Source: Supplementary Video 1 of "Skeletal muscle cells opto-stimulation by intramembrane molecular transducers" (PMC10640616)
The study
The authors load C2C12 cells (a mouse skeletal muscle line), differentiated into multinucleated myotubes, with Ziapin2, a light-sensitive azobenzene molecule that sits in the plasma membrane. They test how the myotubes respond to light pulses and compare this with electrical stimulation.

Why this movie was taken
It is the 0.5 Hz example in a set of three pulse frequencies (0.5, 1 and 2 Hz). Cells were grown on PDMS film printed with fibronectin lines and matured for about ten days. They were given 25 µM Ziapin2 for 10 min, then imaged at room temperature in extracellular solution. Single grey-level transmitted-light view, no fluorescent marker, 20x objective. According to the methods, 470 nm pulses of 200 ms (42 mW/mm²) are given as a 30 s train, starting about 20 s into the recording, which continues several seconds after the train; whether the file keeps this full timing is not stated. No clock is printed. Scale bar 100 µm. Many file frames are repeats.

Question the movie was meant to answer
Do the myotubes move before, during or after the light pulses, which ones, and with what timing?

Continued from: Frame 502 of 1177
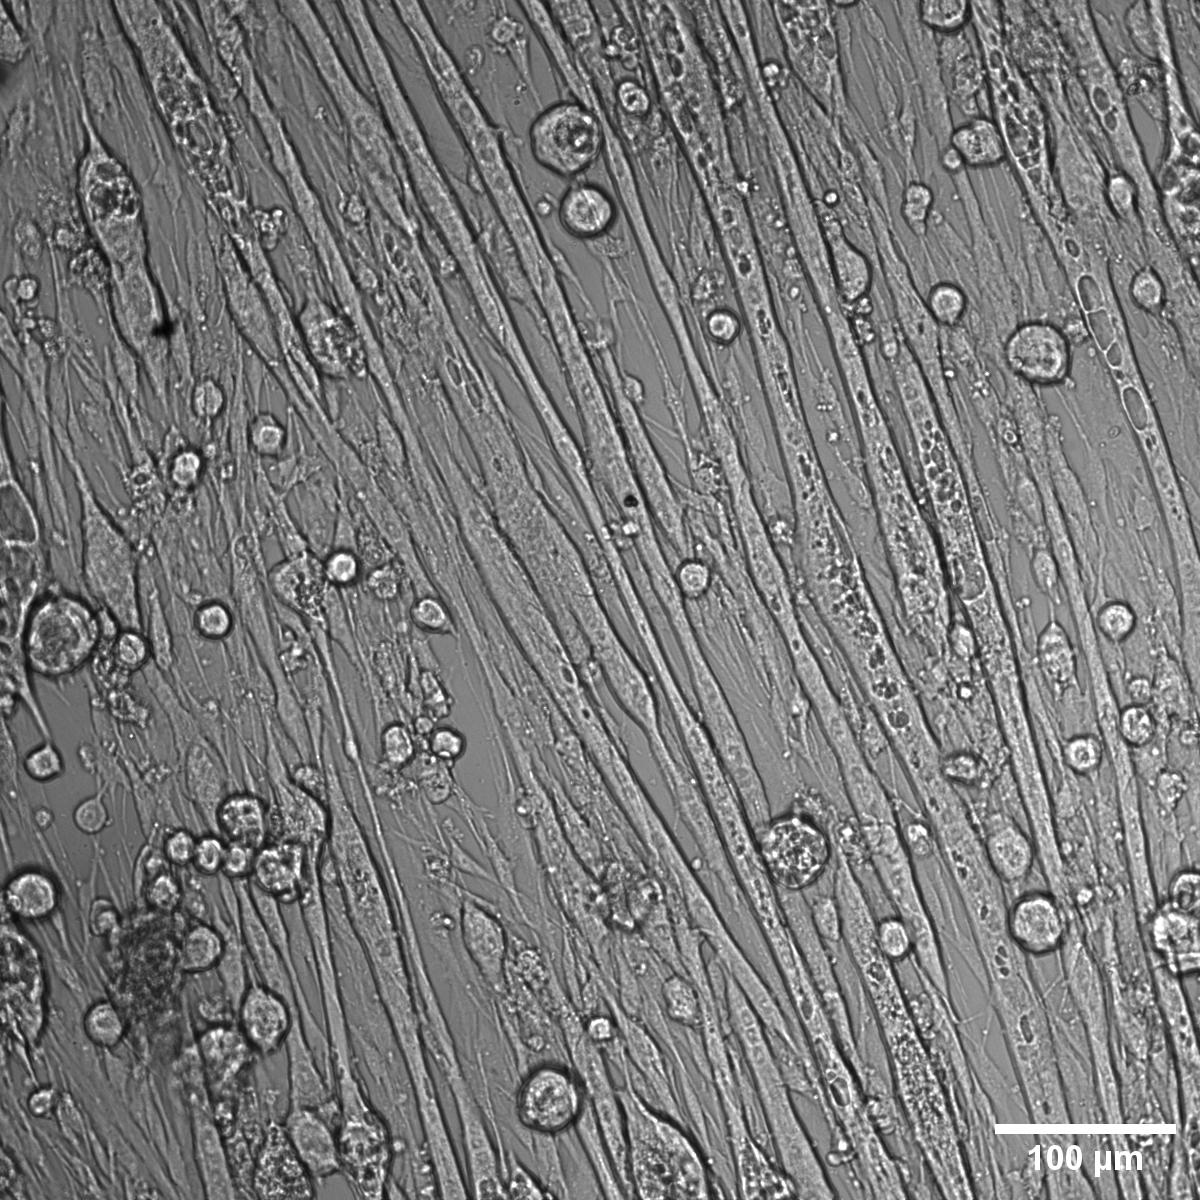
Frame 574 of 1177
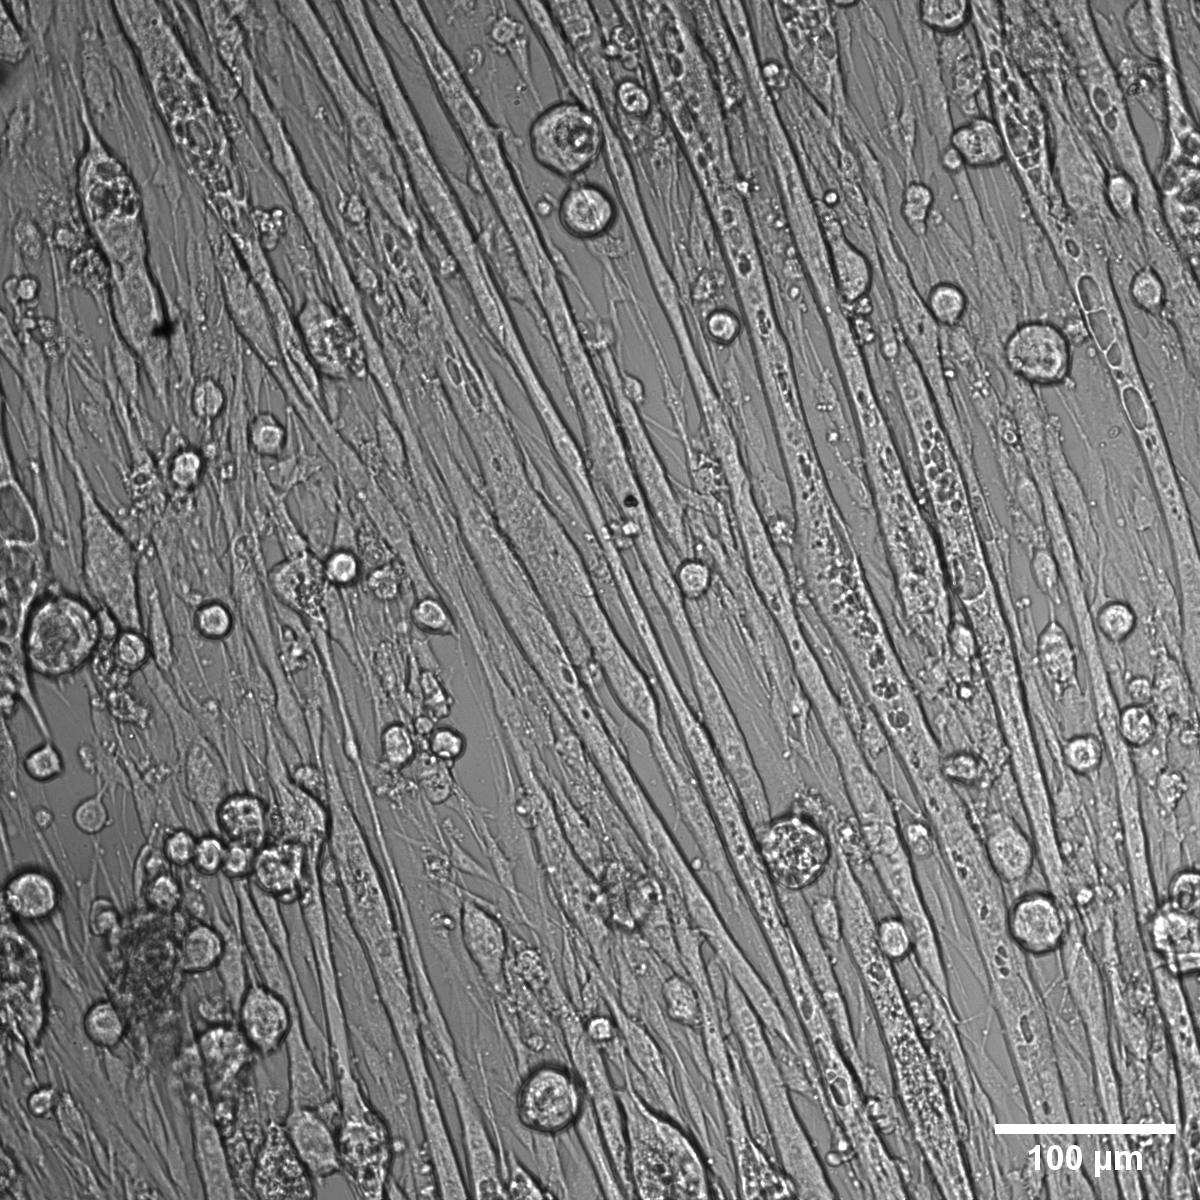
Two further contractions pass through the responding myotubes, the third and fourth of the train, and the fifth pulse is arriving as the interval ends. Each twitch begins as its light goes off, peaks roughly 0.15 s later and has mostly relaxed well before the next pulse, so the cells spend most of each two-second cycle at rest. The central myotube again moves by close to 3.8 µm, the one beside the rounded cluster by about 2.9 µm, and the fibre beside the granular rounded cell by about 1.6 µm.

The near-constant size says that stores and membrane excitability recover between pulses; neither fatigue nor growth with repetition is visible. The relaxed position keeps creeping instead, with the central myotube now about 1 µm toward its shortened state. The same cells respond each time and the far-side myotubes never do, so responsiveness belongs to the cell, perhaps through its sarcomere maturity, coupling or Ziapin2 loading, and does not vary from pulse to pulse.

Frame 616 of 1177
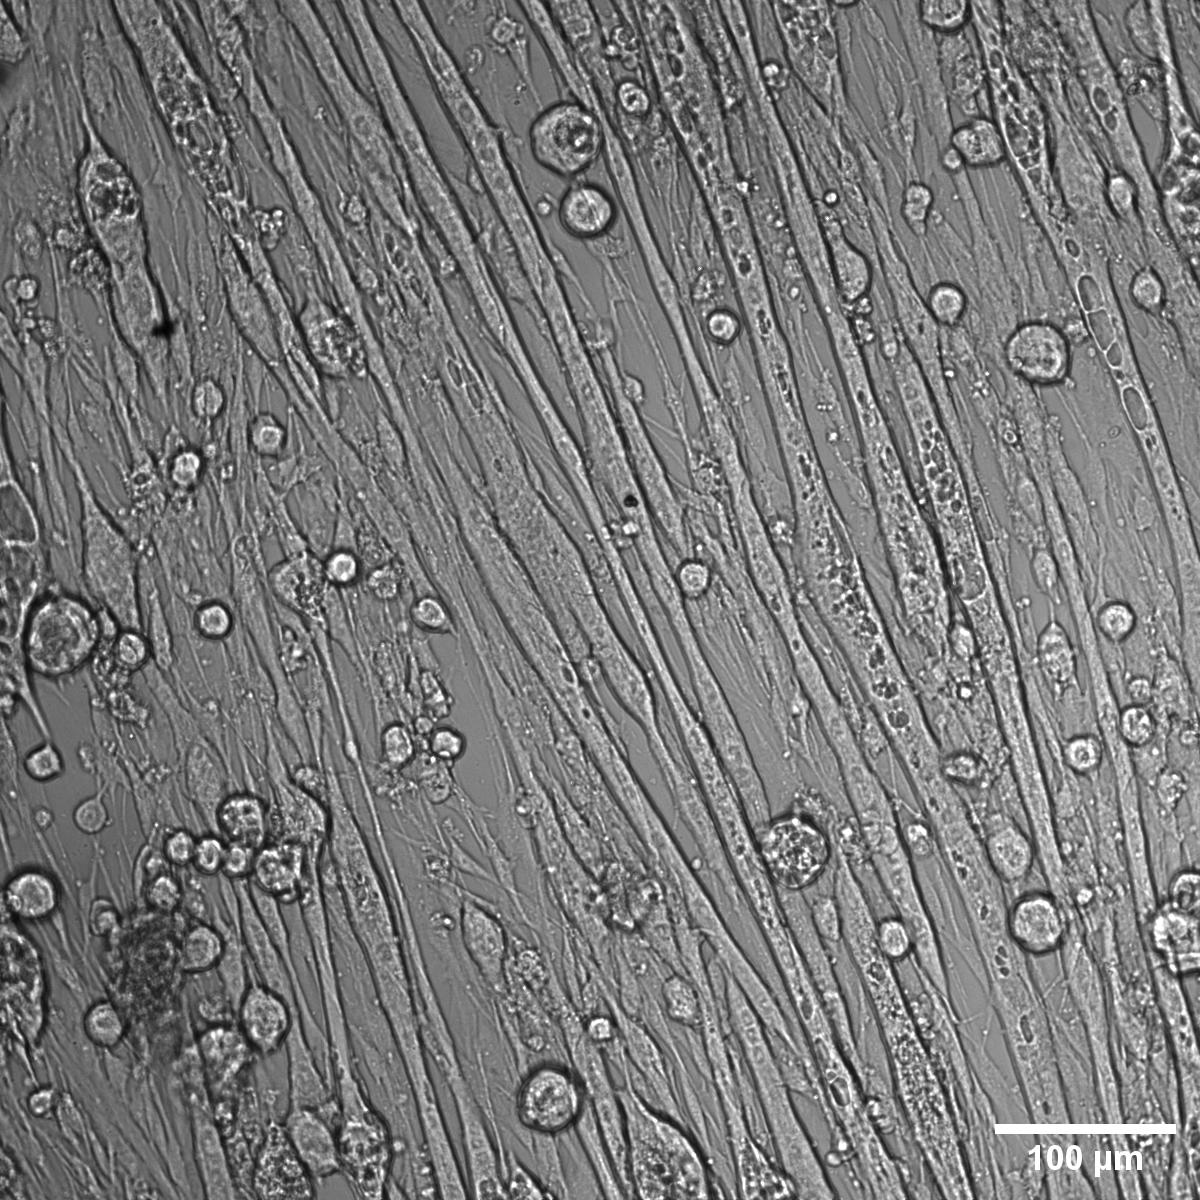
The responding myotubes give their fifth twitch, again just as the light goes off, and are beginning the sixth as the interval closes. The broad central myotube and the one beside the rounded cluster pull along their own length and spring back, carrying attached rounded cells with them, and the excursion (about 3.6 and 2.8 µm) is close to that of earlier twitches.

Such steady following means excitation neither fails nor builds up at 0.5 Hz. Each calcium transient is apparently cleared by SERCA before the next, as single twitches do not sum. The small residue left after each one does add: the central myotube now rests about 1.1 µm toward its shortened position. That may be crossbridges that release slowly or a gradual slip of its hold on the fibronectin. The heavily vacuolated rows of myotubes away from the cluster stay still, so the pull is not passed to them across the monolayer.

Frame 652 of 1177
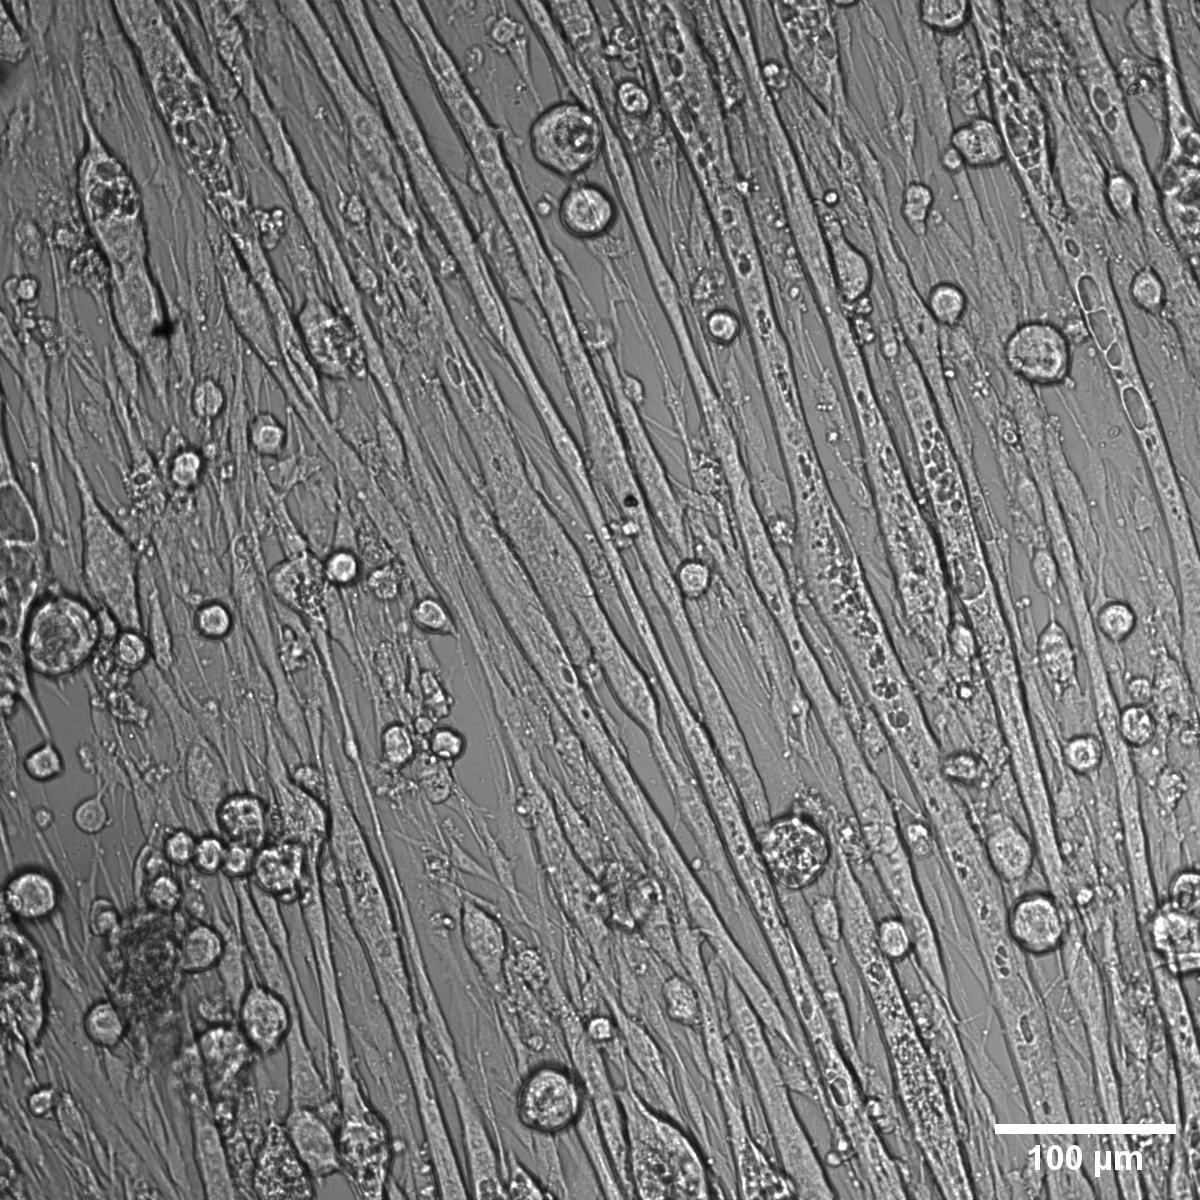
The sixth twitch completes in the responding myotubes, and the seventh pulse lights them as the interval ends. Around the rounded cluster the difference between active and dragged cells is clear: the broad, vacuole-bearing myotube slides about 2.7 µm along its axis, while the slender myotube alongside moves about 0.35 µm and the bent cell and fine processes in the gap by 0.1–0.2 µm. The thin cells are probably being pulled by a contracting neighbour and are not strong responders themselves.

After the twitch, the active cells relax quickly at first and then slowly for the rest of the cycle, as expected when most crossbridges detach with the falling calcium and a slower elastic or residual-tension component follows. The myotubes remain still during most of the lit period and move when it ends. With a fixed pulse of about 0.2 s, a constant delay after light onset and a trigger at light-off would look the same.

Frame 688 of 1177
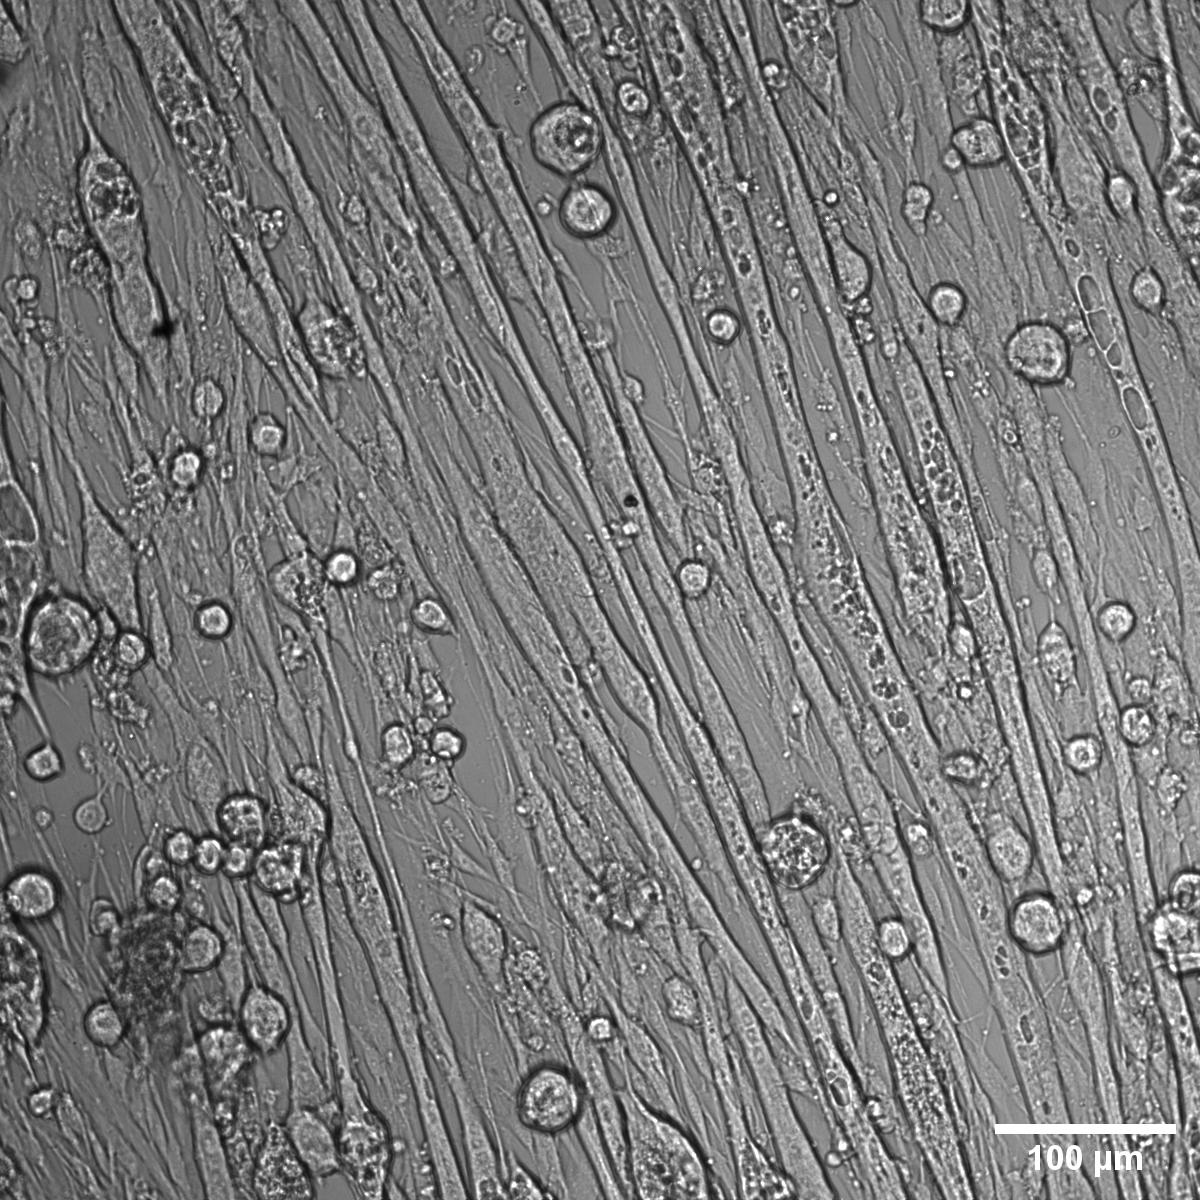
The myotubes contract for the seventh time. In the broad myotube beside the rounded cluster the small vacuoles shift together along the cell axis by close to 3 µm and return, and the broad central myotube shortens toward its middle in the same moments. The cells therefore fire in near synchrony, within about 0.1 s, as expected when a shared light pulse triggers each one, without a wave passing from cell to cell.

The twitch is as large as at the start of the train, so seven pulses have produced no visible fatigue, and no new fibre has joined. Within the cycle the cells have relaxed by most of their excursion before the eighth pulse begins at the end of this interval. The thin cells and processes around the cluster move by no more than a few tenths of a micrometre and are probably passengers. The myotubes farther from the cluster, including the heavily vacuolated ones, stay in place.

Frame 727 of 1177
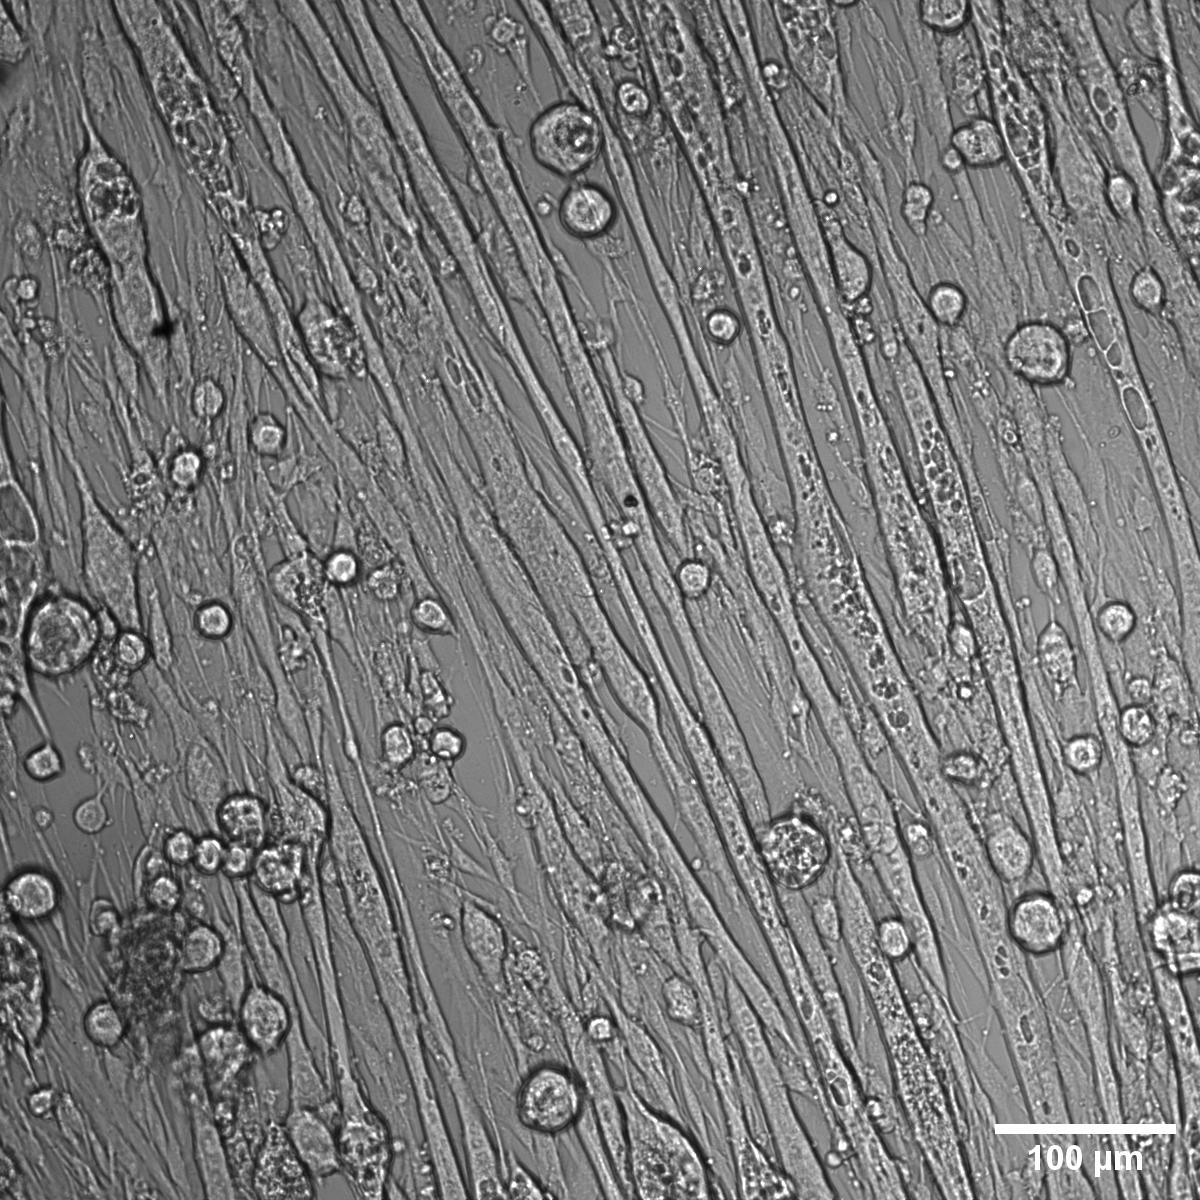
The eighth pulse is followed by an eighth twitch of the same myotubes, and the ninth light arrives as the interval ends. The broad central myotube pulls in by about 3.6 µm and the one beside the rounded cluster by about 2.9 µm, with the vacuoles inside each moving together with the cell, so the contents travel with the contracting filaments and are not being squeezed locally.

The response is now well established as one twitch per pulse. Its constancy suggests that each light pulse brings the membrane past the point where calcium release is strong, since a depolarization hovering near threshold would probably give some failures. Relaxation still leaves a remainder: the resting position of the central myotube has crept by about 1.4 µm since the first pulse, more slowly per pulse than at first. Myotubes away from the cluster remain still, whether smooth or vacuolated.

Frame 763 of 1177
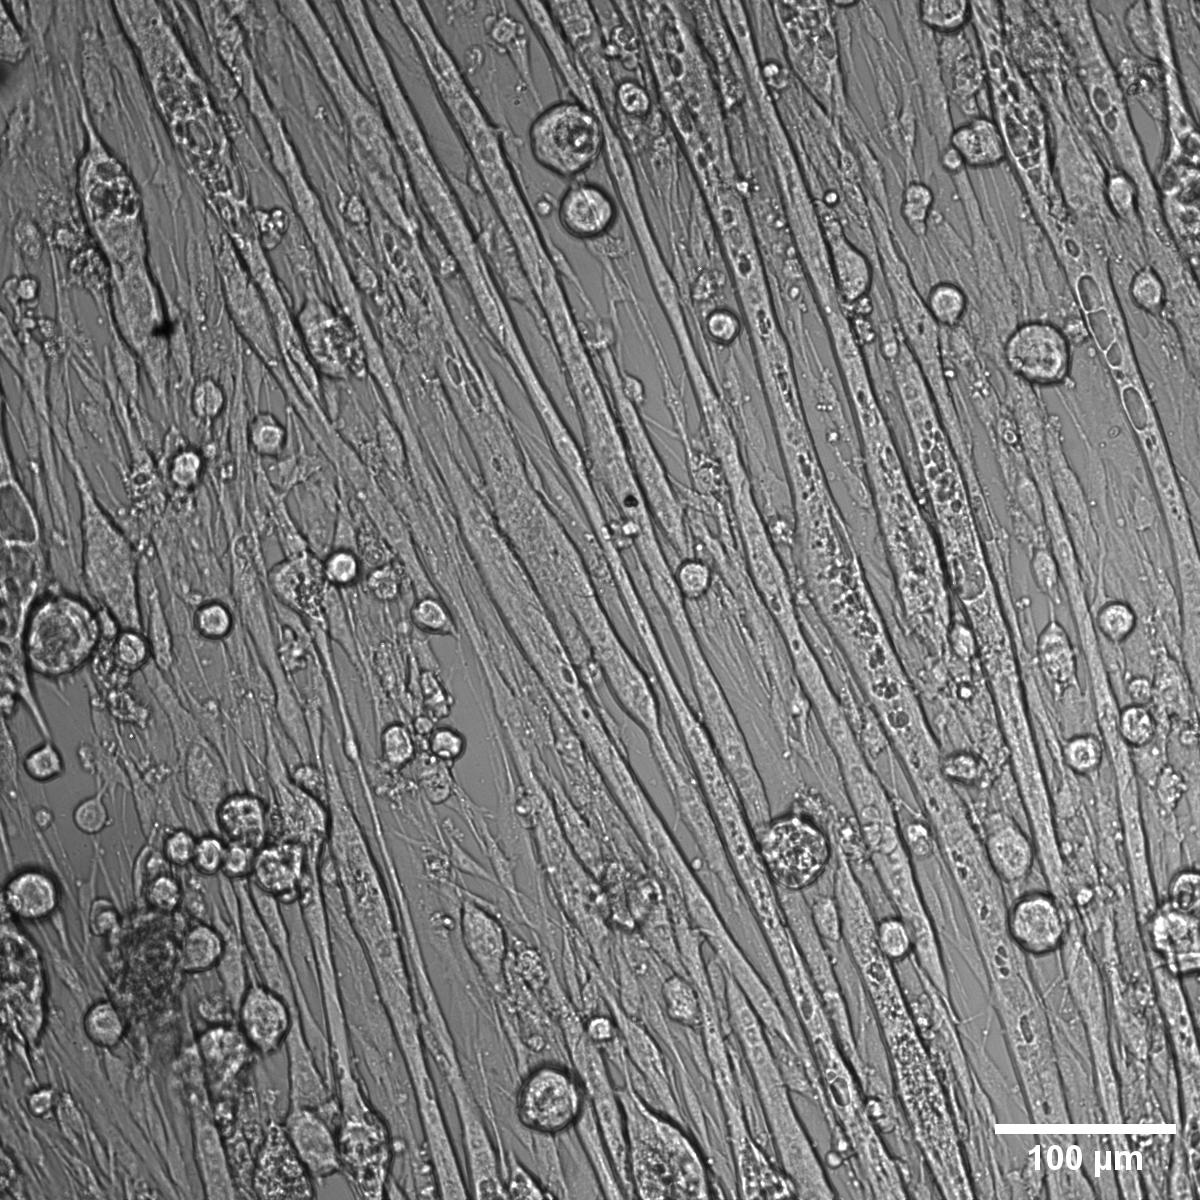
The ninth twitch runs its whole course here. The central and cluster-side myotubes begin to shorten as the light ends, peak about 0.35 s after light onset, are half relaxed near 0.5 s and then settle, with the last tenth of the excursion taking about a second. This is a slow single twitch, as expected in immature muscle at room temperature, where calcium uptake by SERCA and crossbridge detachment are slow.

The movement is along each fibre and amounts to 3–4 µm at most, so these cells shorten visibly despite being held along the fibronectin. A displacement of this size still says nothing about force: a firmly anchored myotube could pull hard and move little. The weaker movement of neighbouring fibres may therefore mean poor excitation, firmer anchorage, or simple drag. Far-side myotubes do not move, and no twitch occurs between pulses.

